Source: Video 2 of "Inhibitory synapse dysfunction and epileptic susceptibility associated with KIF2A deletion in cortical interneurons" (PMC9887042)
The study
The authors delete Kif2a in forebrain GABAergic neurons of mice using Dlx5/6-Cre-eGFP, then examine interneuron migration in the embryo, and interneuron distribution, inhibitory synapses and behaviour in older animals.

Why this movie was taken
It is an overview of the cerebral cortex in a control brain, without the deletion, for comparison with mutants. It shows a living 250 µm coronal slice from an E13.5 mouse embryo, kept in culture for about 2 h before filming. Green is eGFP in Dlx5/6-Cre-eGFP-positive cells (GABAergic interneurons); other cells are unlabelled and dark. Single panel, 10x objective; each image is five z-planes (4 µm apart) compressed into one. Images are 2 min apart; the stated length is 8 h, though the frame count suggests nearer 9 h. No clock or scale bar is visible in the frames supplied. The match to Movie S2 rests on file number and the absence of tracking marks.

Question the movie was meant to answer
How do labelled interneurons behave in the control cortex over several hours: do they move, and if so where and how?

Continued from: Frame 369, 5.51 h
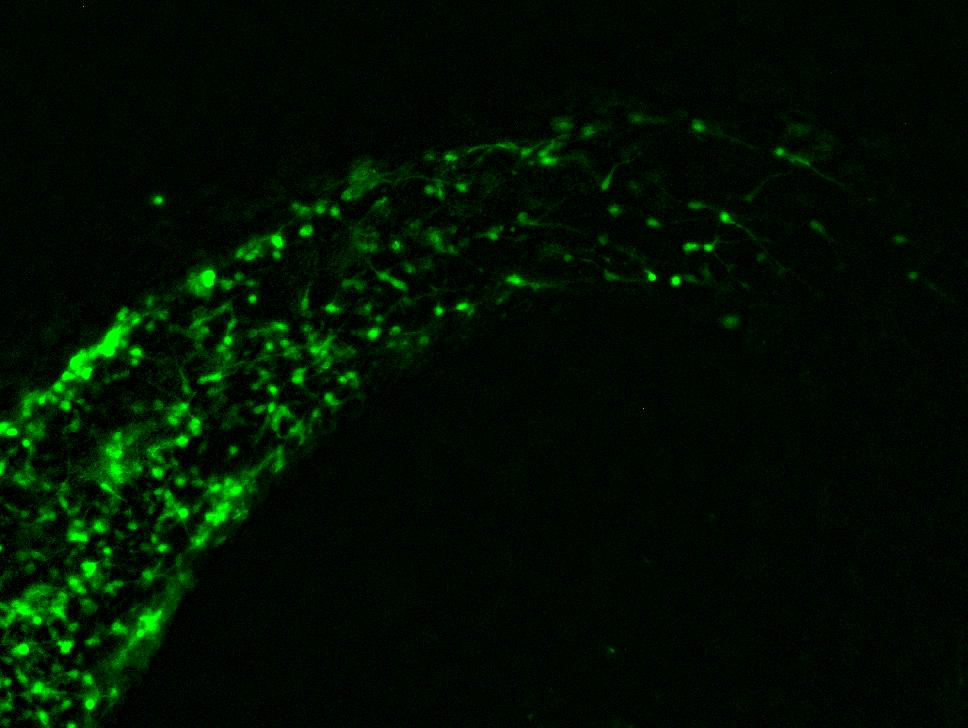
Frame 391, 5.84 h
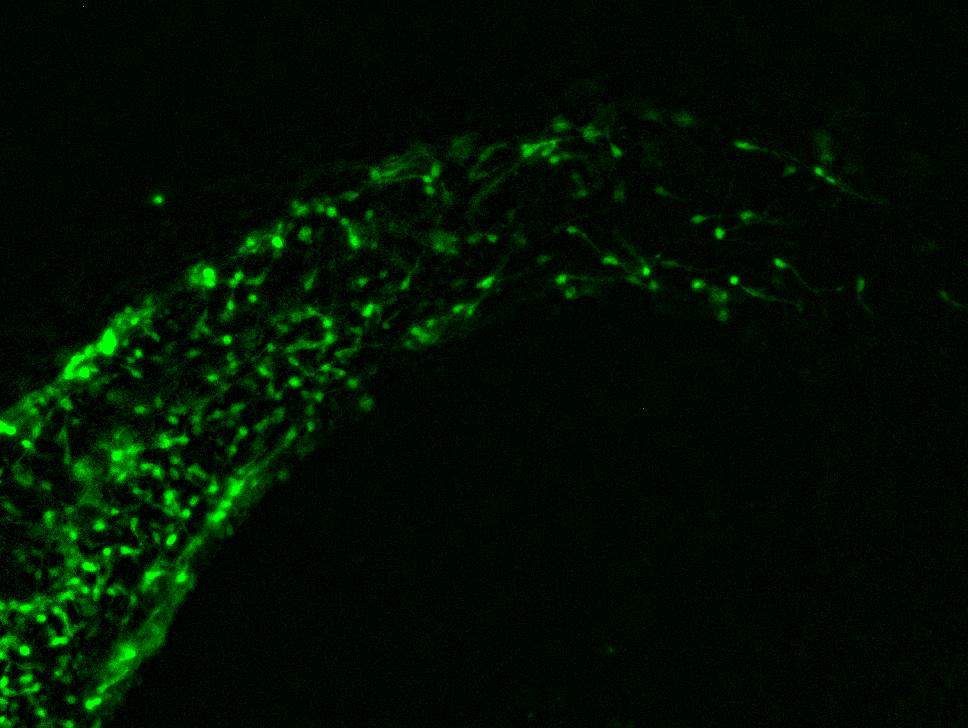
The control interneurons keep travelling by staggered jumps, with pioneers on both routes advancing independently. Near the surface, the former tip cell ends its latest pause, runs dorsally until about 5.6 h, then barely moves with a process still ahead. The cell behind it advances more evenly along its own process, so superficial movement is not always start-stop at this time resolution. Beneath them, a soma that had pointed inward holds until about 5.68 h, then moves quickly deeper, probably as its nucleus is drawn forward. The leading scout jumps early and creeps; its rear companion fades, probably out of focus.

Along the deep route, one soma moves dorsally into its long process within minutes, then slows. In the lateral cortex, the bright clump on the deep margin loosens into a strand of aligned somata, supporting tangential traffic there, though refocusing may contribute. A rounded soma beyond this margin could be heading toward the ventricle, but its arrival path is unseen. The main superficial clusters stay largely fixed.

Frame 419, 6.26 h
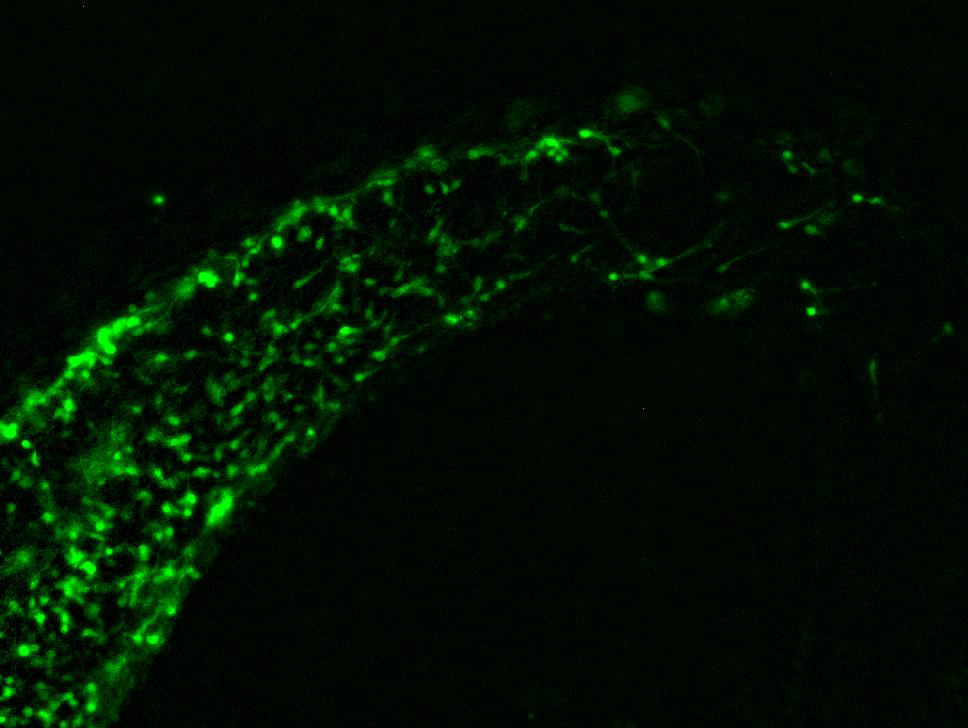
The control interneurons now turn inward at the very front, while cells behind them keep jumping dorsally. The cell that left the superficial route near 5.3 h moves deeper until about 5.98 h and slows with a long process ahead. It then jumps again after about 6.13 h, a second somal advance along an existing path, and now lies deeper than the leading scout. That scout, still the most dorsal cell, also shifts inward.

Behind them, a soma runs down its process and decelerates from about 6.05 h, halting beside its neighbour. That neighbour, previously pointing inward, now has a thin dorsal process. This suggests it is resetting direction during a pause, probably by stabilising microtubules in a new branch. Nearer the surface, the former tip cell jumps between about 5.92 and 6.05 h, then slows with a bright spot again ahead of it. Its follower advances more steadily.

Laterally, the deep-margin strand becomes a compact clump again, so its earlier loosening is weaker evidence for traffic. The rounded soma beyond the margin is lost and so gives no evidence of further movement toward the ventricle; refocusing may explain both.

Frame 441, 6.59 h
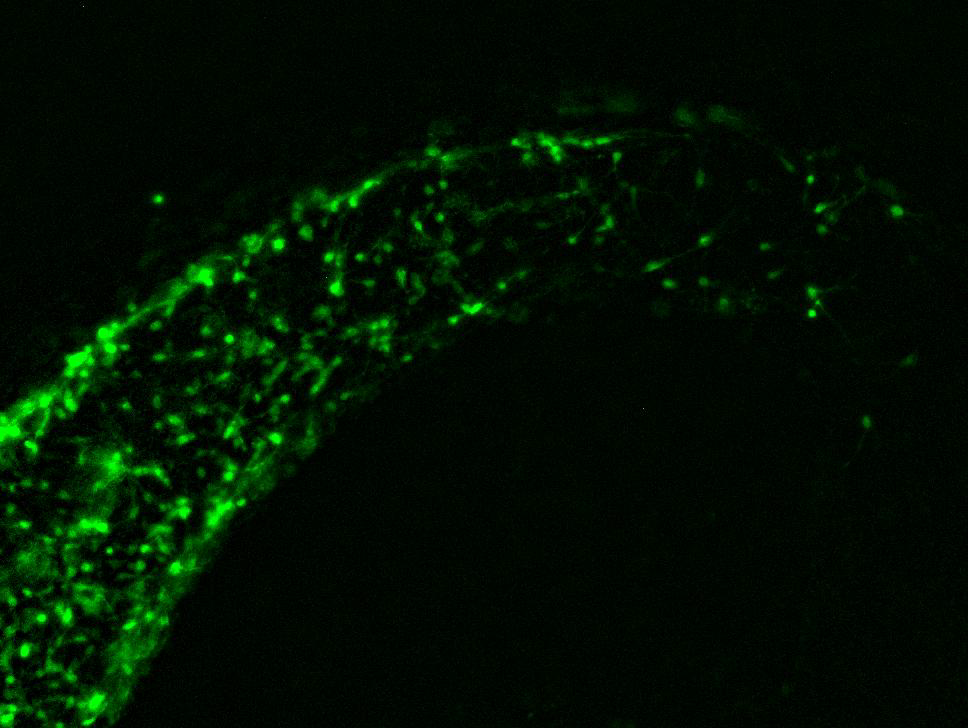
The control interneurons deepen the inward turn at the front, and several cells behind them complete fresh somal jumps. The foremost inward-turning cell moves deeper along its process until about 6.37 h, slows, then jumps again just after 6.49 h; its process now bends onward. The most dorsal scout takes a similar inward course, fastest near the end, so this turn is shared, perhaps through common cues.

Nearer the surface, the former tip cell runs until about 6.43 h, then nearly stops. Its soma reaches the place of the bright spot ahead and no separate body remains, which fits a swelling where the centrosome leads the nucleus, although overlap with another cell is possible. Another soma below travels its whole visible process by about 6.37 h, then pauses. Further back, one soma advances along its process and another follows onto that path, elongating late.

The superficial stream sends thin processes well beyond its bright cluster, probably preparing another advance, though refocusing may lengthen them. The neighbouring pair below the front barely moves but keeps processes extended. Laterally, the deep-margin cells blur together, adding no clear evidence of traffic.

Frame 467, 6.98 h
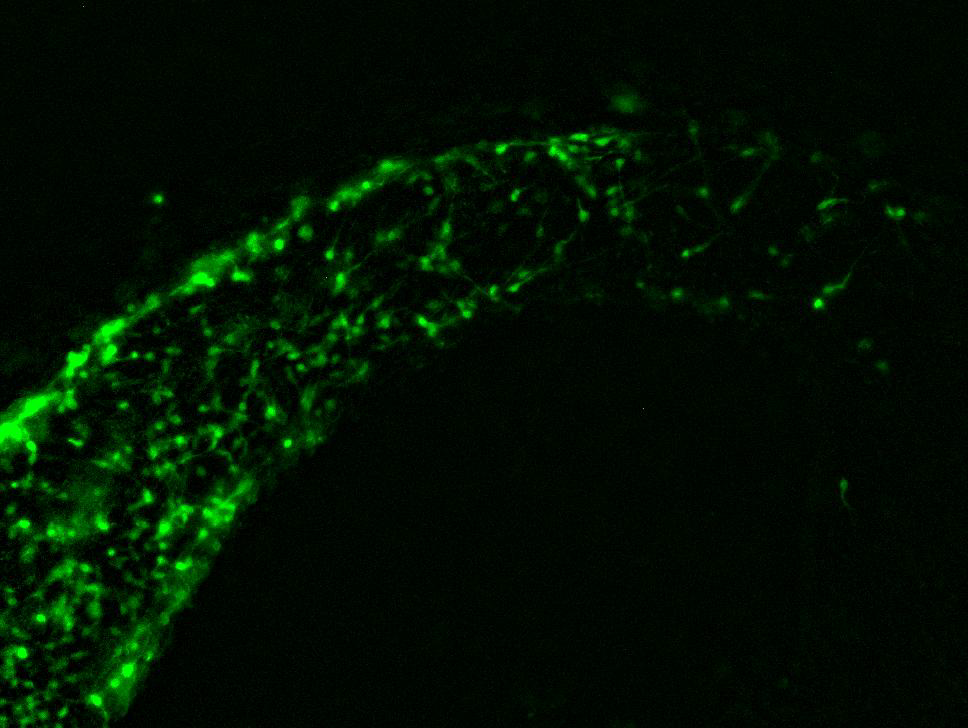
The leading interneurons push further along their inward course, while one cell behind them turns the other way. The foremost of them, the cell that left the superficial route near 5.3 h, holds until about 6.73 h, then its soma follows the process it had laid out and moves fast after about 6.85 h, ending with only a short, curved process ahead. Because the cortical wall bends here, this may be travel toward the medial wall rather than toward the ventricle. The former leading scout shifts early, then creeps.

Beneath the superficial front, one soma moves along a long process pointing back toward the surface. Its follower advances until about 6.73 h and stalls. Movement between levels therefore runs both ways, each turn probably requiring microtubules to be rebuilt in a new branch. The paused neighbouring pair also stirs: after about 6.85 h one body stretches dorsally along a lengthening process.

The stream's elongated somata now occupy part of the space its processes had spanned, supporting the suspected advance, and some inner cells point deeper. The former tip cell stays put. Laterally, refocusing dominates.

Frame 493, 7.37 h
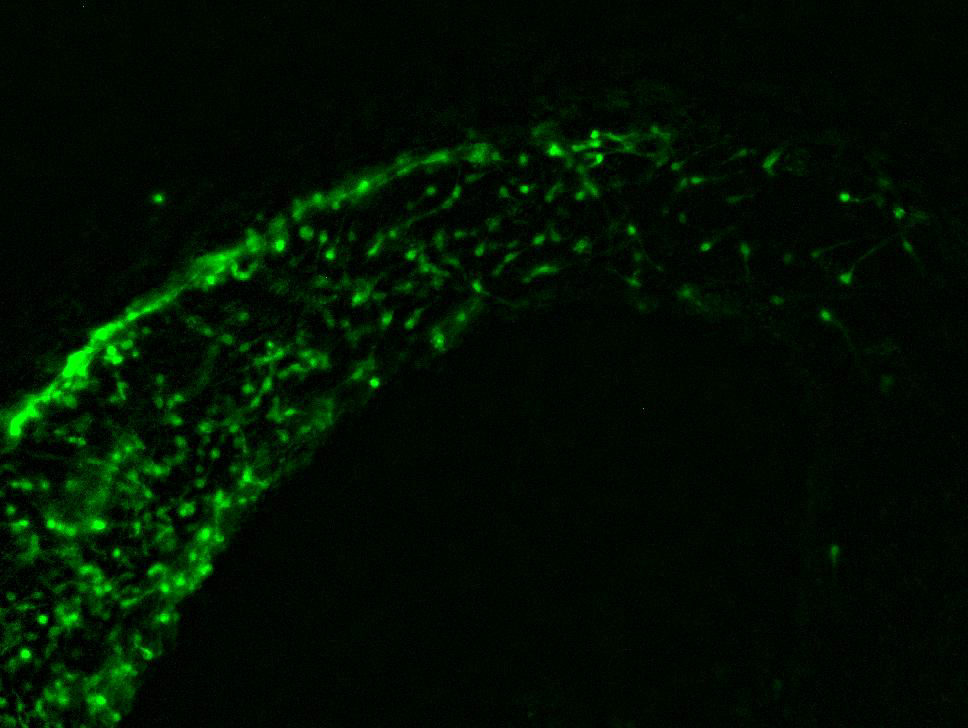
The foremost interneuron now settles the question I left open: it travels along the medial wall, parallel to the presumed ventricular surface, so its inward turn looks like tangential migration round the bend. Its soma advances quickly from about 7.04 to 7.18 h, slows, then steps forward again, keeping a thin process ahead.

Behind it, the neighbouring pair separates. One body shifts dorsally by about 7.12 h, then stalls with a long process, while the other barely moves yet grows a new process along the medial bend by about 7.24 h. A pause thus again allows repolarisation, probably by building microtubules into a new branch. Further back, a soma runs up its surface-pointing process until about 7.18 h and stops near the superficial route, confirming return traffic.

The former tip cell only creeps. In the lateral cortex, somata line the deep margin more distinctly, but refocusing changes the whole region, so this adds little evidence for flow.

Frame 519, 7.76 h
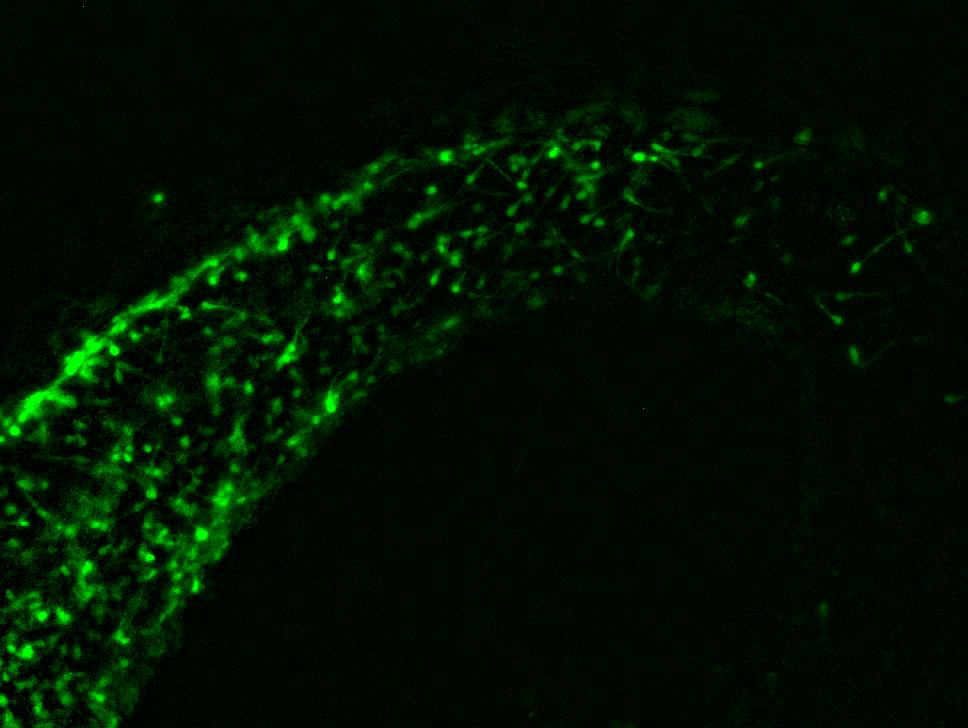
The interneurons that have reached the medial bend now take different courses. The foremost one keeps moving along the medial wall, with most of its progress after about 7.5 h, and fades, probably out of focus. The dim former leading scout behind it instead heads away from the ventricular side, fastest between about 7.5 and 7.65 h, so entering this wall does not commit cells to one track.

The neighbour that had grown a process along the bend moves its soma that way, quickest around 7.55 h, and meets a dim cell already there. The two overlap until about 7.7 h and then part: one carries a process that has pointed away from the ventricle since about 7.6 h, the other a thin, curved process leading back toward the dorsal cortex. Which is which cannot be told, so the outward process may mean repolarisation during a pause or simply belong to the dim cell. From behind, a third soma slides past the top of the bend along its own outward-pointing process. The former partner barely moves and keeps its long dorsal process.

Farther back, one soma runs inward along its process by about 7.57 h, then stops and rounds up. Laterally, the main superficial clusters stay put, and refocusing obscures deep-margin movement.

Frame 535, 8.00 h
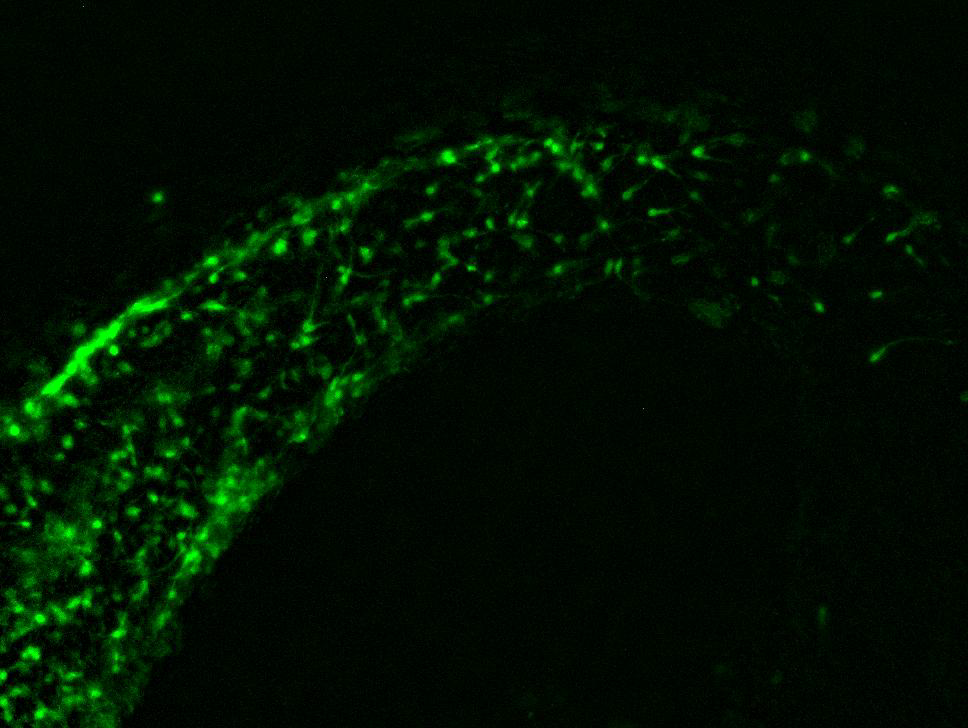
Three interneurons at the medial bend now head in different directions, each along a process already in place. The one whose process points away from the ventricle holds still while that process lengthens, then its soma steps forward around 7.9 h and slows with a long process still ahead. This gives a clear sequence of process growth, then somal jump, as expected if microtubules extend the branch before motors pull the nucleus in. Nearer the outer surface, another soma runs up its long process until about 7.88 h, then stalls.

The soma with the curved process moves back along it, mostly after 7.88 h; if it is the cell that had rounded the bend, it is reversing. Its neighbour advances along a process pointing away from the ventricle. The former leading scout is leaving the field, while the cell on the medial wall hardly moves.

Behind the front, somata form an oblique file beneath the superficial stream by 7.93 h, perhaps another inward exit, though refocusing may contribute. Laterally, refocusing again blurs the superficial clusters and the deep margin, and no clear flow emerges.

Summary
GABAergic interneurons born in the ventral forebrain invade the cortex as individuals: a leading process picks a path, the soma follows in a jump, then the cell pauses and may choose again. At 0 h eGFP-positive cells crowd the presumed lateral cortex and thin into a short superficial file, with almost none beyond. By about 2 h they span the lateral wall down to the presumed ventricular surface. By 3.24 h the superficial stream has lengthened, a deeper fan has opened beneath it, and pioneers run ahead in different directions. From about 3.8 h cells leave the superficial stream inward, and by 5.18 h many occupy the space below it. Two leading cells turn inward from about 4.3 h; another, which leaves the superficial route near 5.3 h, follows the medial wall by 7.37 h. By 8.00 h interneurons populate the whole dorsal arc, and some at the bend head away from the ventricle. Microtubule remodelling, which KIF2A promotes, probably underlies branch choice and somal jumps, but microtubules are unlabelled, so that remains inference.

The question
Yes: control interneurons move, and the movie answers this clearly for the advancing front. The overall direction is tangential, from lateral to dorsal and then around the medial bend (compare 0, 3.24, 5.18 and 8.00 h). An isolated cell outside the cortex shifts by less than a soma width from about 0.9 to 8.00 h, so drift does not explain the advance. Movement is mostly saltatory, with processes leading somata (3.5, 6.1–6.5 and 7.9 h), and cells also change level, inward at 3.9–5.2 h and outward at 2.2–2.6 and near 7.1 h. In the crowded lateral cortex, refocusing and overlap hide many paths here, but the authors' tracks on what looks like the same recording (Movie S3) show cells moving dorsally and crossing levels both ways while some near the outer surface hardly move. Speeds and the effect of KIF2A need calibrated tracking and mutants.

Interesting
First, pausing cells often grow a new process before moving in a new direction (2.2, 4.3 and 7.2 h), so pauses may be when cells repolarise. I am fairly confident of the sequence, less so of its purpose. Imaging centrosome and microtubule plus-end markers in sparse cells, with brief local microtubule disruption, would test it.

Second, traffic between levels runs both ways: cells leave the superficial stream, yet others return toward it at 2.2–2.6 h and around 7.1 h. Cells may keep sampling cues such as CXCL12 rather than commit to one route; in other work, disrupting its receptors CXCR4 or CXCR7 makes interneurons leave their streams too early (PMC4396449). I am confident of individual turns, but not of their frequency or cause. Three-dimensional tracking with CXCR4 or CXCR7 blockade would test this.

Third, the deep edge of the population reaches the presumed ventricular surface within about 2 h and stays there. Interneurons may be visiting the ventricular zone, or travelling along it, rather than keeping to a lane above it. Confidence is moderate, because focus shifts over the same period and the line is unlabelled. A ventricular-zone marker with deeper, calibrated stacks would distinguish these.

